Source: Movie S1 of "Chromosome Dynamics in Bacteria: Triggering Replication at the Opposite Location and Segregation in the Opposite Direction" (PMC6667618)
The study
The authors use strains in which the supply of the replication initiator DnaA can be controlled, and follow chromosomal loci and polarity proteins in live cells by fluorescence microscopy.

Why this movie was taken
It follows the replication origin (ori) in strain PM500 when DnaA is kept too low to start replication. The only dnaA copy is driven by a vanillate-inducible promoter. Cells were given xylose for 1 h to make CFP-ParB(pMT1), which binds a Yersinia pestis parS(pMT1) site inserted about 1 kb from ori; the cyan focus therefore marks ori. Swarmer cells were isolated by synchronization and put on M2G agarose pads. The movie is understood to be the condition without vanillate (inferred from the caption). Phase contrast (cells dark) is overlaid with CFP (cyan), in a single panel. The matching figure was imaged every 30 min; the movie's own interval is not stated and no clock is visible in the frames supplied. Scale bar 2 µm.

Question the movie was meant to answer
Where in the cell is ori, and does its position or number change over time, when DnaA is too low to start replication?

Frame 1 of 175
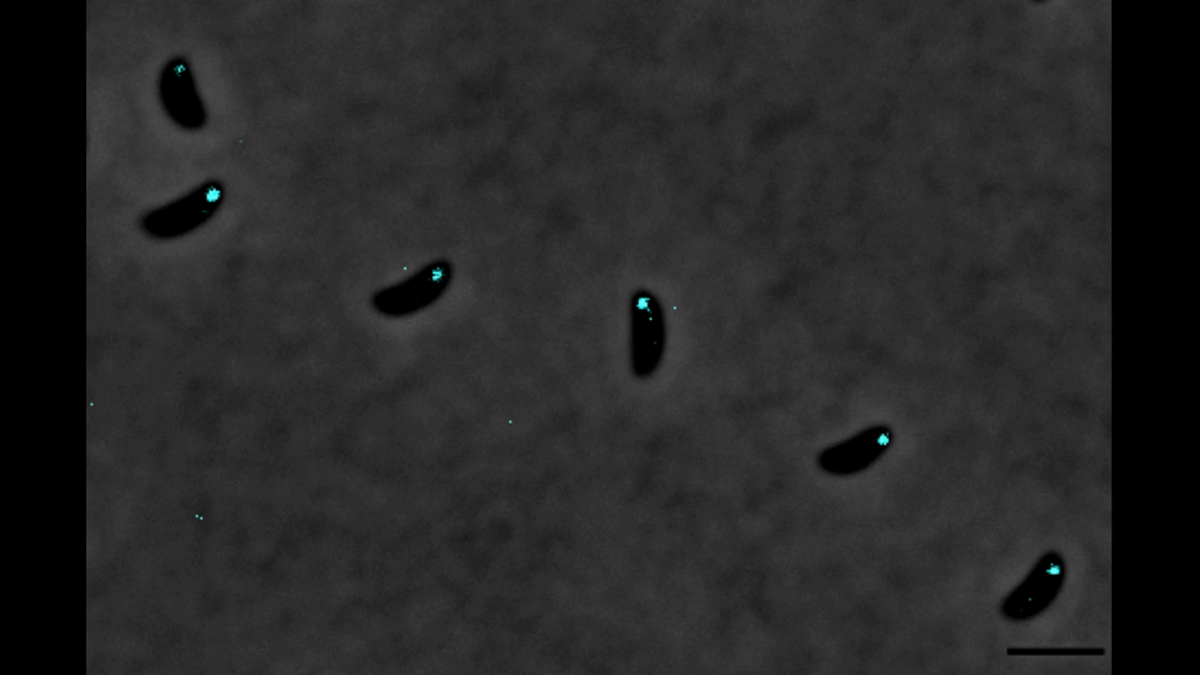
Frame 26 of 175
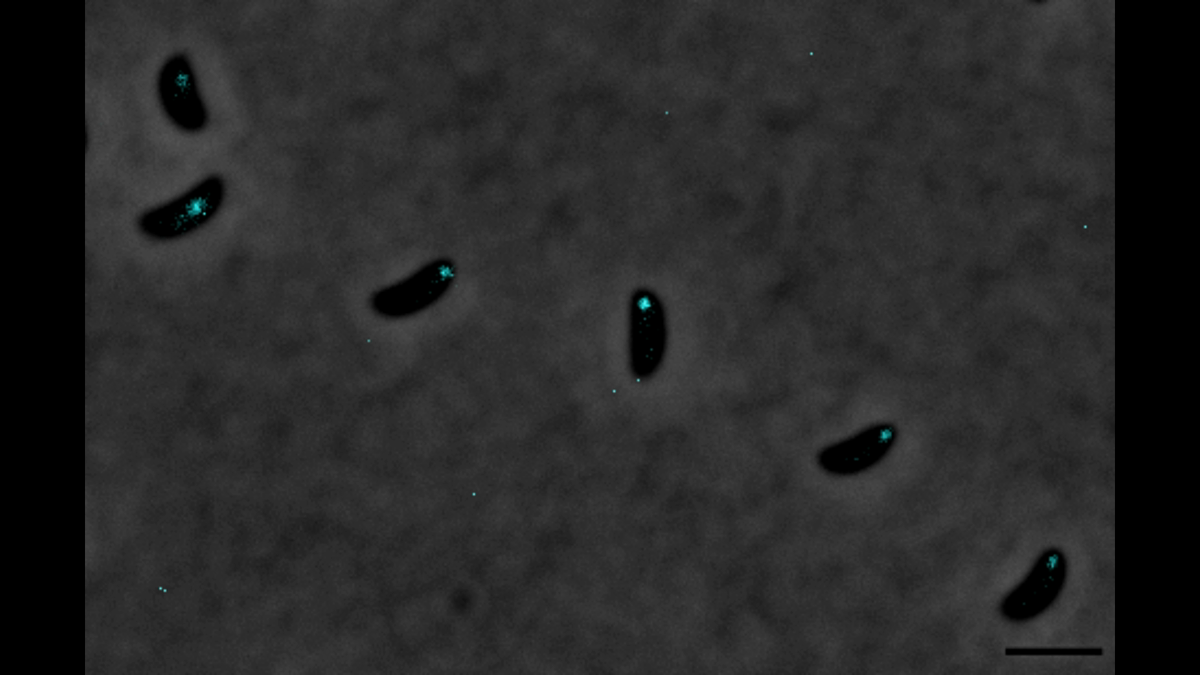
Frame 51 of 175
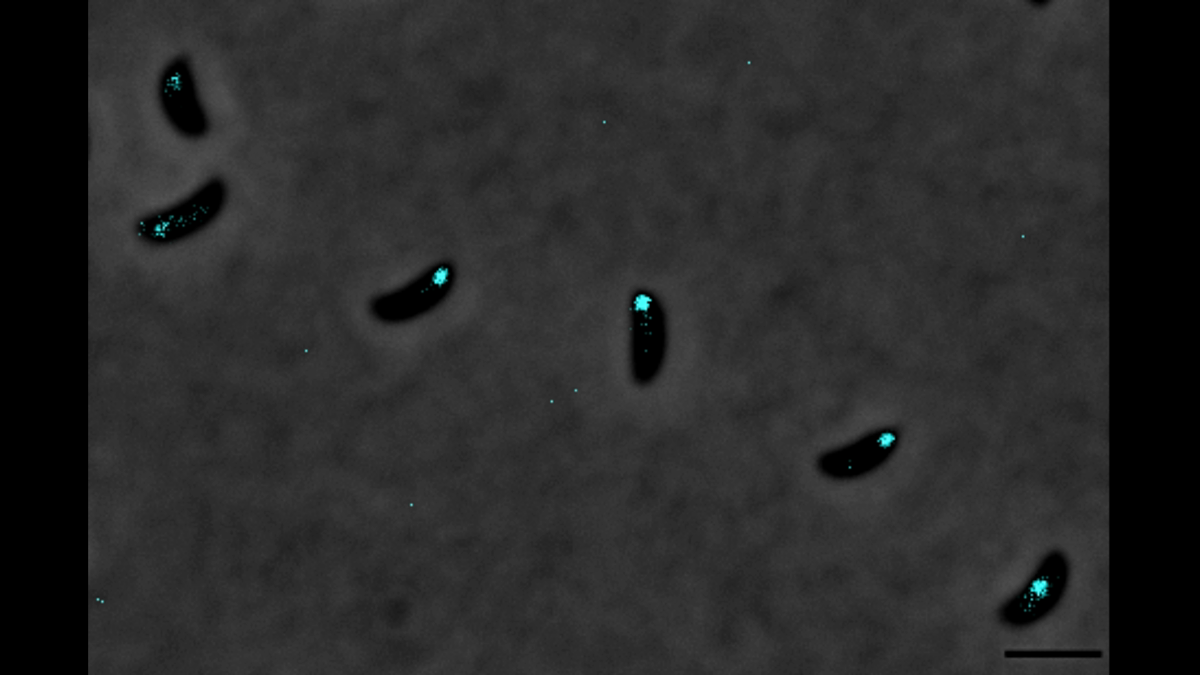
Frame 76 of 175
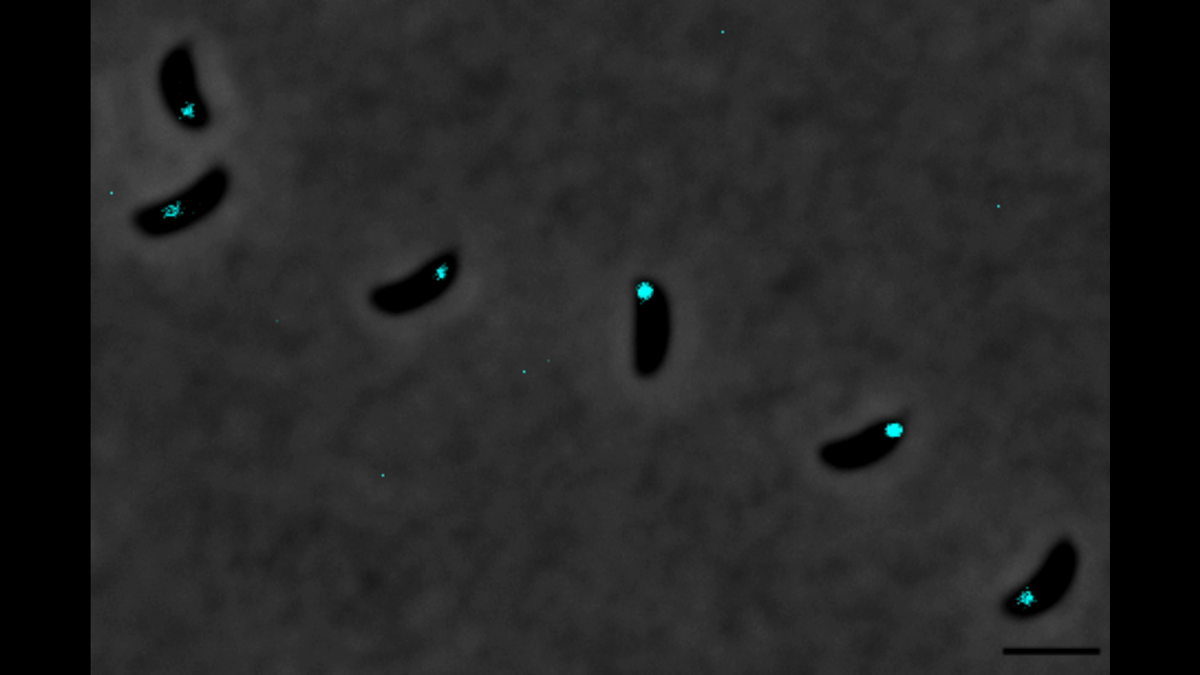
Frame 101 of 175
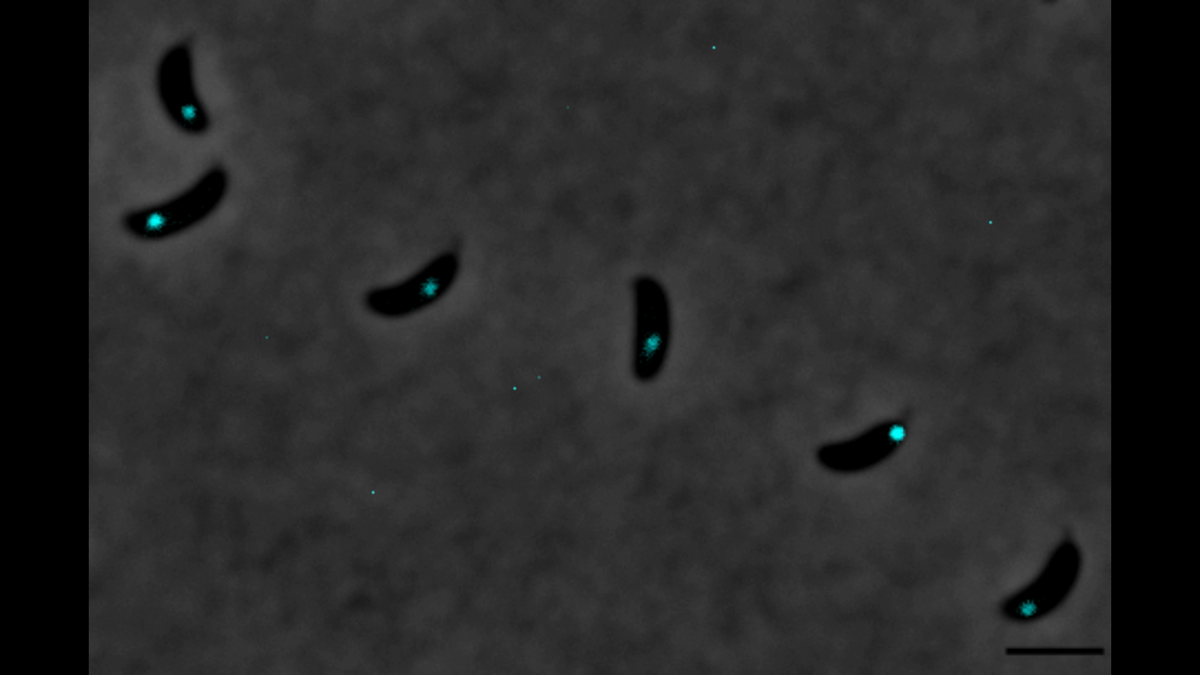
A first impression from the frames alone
A single, apparently unduplicated ori leaves its pole and crosses the cell. In frame 1 each ParB(pMT1) focus lies just inside one pole. By frame 126 every focus has left that pole, and by frame 151 three lie at the opposite pole and three in the far half. No compact focus remains behind in any image. Established view: ParA normally carries one of two replicated ParB-parS complexes while the other stays anchored. Inference: with DnaA presumably too scarce, the centromere complex can be released and moved without a sister, so replication is not needed for release or transport. Elongation of about 0.6-1.0 µm is too small to explain near-complete crossings.

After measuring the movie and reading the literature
Single replication origin crosses the cell without visible duplication
With the replication starter protein DnaA kept low, the one visible origin focus left its starting end in 6 of 6 bacteria and reached the other end in 3 of 6, which is the result the movie was published to show.

Three tests that the interpretation needs cannot be run on this movie: DNA content, a ParA block during depletion, and complete loss of DnaA. The movie shows where one label goes; it does not show why.

A Caulobacter swarmer cell keeps its replication origin at the old pole, where the stalk forms. Normally the origin is copied, one copy stays, and ParA carries the other across. Here DnaA is kept too low to start copying.

The observation holds. The file has seven distinct images. In 6 of 6 cells the focus starts at 0.12-0.18 of cell length and ends past the middle, and in 3 of 6 it reaches 0.90 or more. Displacement is 1.1-2.4 um; stretching with growth predicts about 0.1 um. A stalk-like projection marks the starting pole in 4 of 6 cells and is not recognised in the other two.

Only one focus is resolved in 41 of 42 cell-images; the exception is a scattered signal in one cell that becomes one focus again. The detector is adequate: an implanted second focus is found in 42 of 42 cases at 0.51 um, and in Movie S2 it finds a second focus in 10 of 12 single-cell measurements after DnaA is restored. It mostly fails at 0.21 um, so a tight sister pair is not excluded.

The interpretation is partly supported. Absence of replication and ParA transport are inferred. The source says earlier work found the movement ParA dependent, but its own ParA block was applied after DnaA was restored. The reader's wording that scarce DnaA permits release is incomplete: a review reports that the centromere stays at the old pole when DnaA is shut off and moves when a little remains. The label is a further caution. Native parS reaches the new pole in about 37% of cells against about 75% here, and the authors suspect the Yersinia ParB.

The finding is the paper's own. The abstract and text state it, the caption of this movie says it, and Fig 2 plots it with a +vanillate control. Fig 3 shows the same depleted strain with one focus at different positions.

What remains is small. Two of six foci step back by 0.24 and 0.31 um before moving on, one of them from a scattered signal. I found no single-cell tracks in the paper, but two events in seven images are a weak lead, and PopZ is usually present at both poles when the centromere is at the new pole. The finding is real but already reported, so interest is low.

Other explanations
1. Replicated but unresolved sisters moving together, ~5%. For: the detector is nearly blind at 0.21 um and weak at 0.29 um; no DNA content shown. Against: sisters would have to stay within about 0.3 um in 41 of 42 cell-images, while two foci separate in 8 of 8 S2 cells after DnaA returns; depleted cells of another strain show one ParB focus.
2. The pMT1 ParB label raises the frequency: contributor ~50%, sole cause ~5%. For: ~75% against ~37%; authors propose it. Against: native parS also moves; Methods cite earlier work that the label does not interfere; normal growth and CFU in Fig S1, though that does not test movement.
3. Loss of anchoring followed by diffusion or passive growth, ~10%. For: reverse steps in c1 and c2, staggered departure. Against: passive growth predicts about 0.1 um; 6 of 6 finish in the far half. Diffusion is not formally excluded with six cells and no clock.
4. Drift, splice or display artefact, ~1%. Positions are relative to each cell and cells depart at different images.

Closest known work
PMC6667618 (opened): same movie, same claim; left over are only the per-cell positions measured here.
PMC6399470 (opened), nearest independent text: review of Mera et al. 2014, unreplicated ParB-parS moves from old to new pole at low DnaA; differs in marker (ParB at parS, not ori).
PMC4234595, Mera et al. 2014 (tried, not available): known only second-hand.
PMC9945499 (opened): same lab; one ParB focus in DnaA-depleted cells; cites DnaA-promoted, ParA-dependent parS translocation; main topic is over-initiation.
PMC10120649 (opened by keyword): ParA and release from PopZ; passages returned do not treat unreplicated ori.
What is left as new: nothing beyond a weak note on reverse steps in 2 of 6 cells.

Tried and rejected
Mask from darkness alone cut bright polar foci out of cells; redone with foci included. First scale-bar search caught the black border; bar read from a pixel row. Brightness for copy number rejected: scaling varies and saturates. Merged cells in S2 left out of the control counts. c2 frame 52 as a duplicated ori rejected: scattered signal, one focus in the next image, but it remains the one exception of 42. An earlier statement that stalks mark the start in 'most cells' is narrowed to 4 of 6. The idea of loose capture at the new pole was dropped after Fig 7.

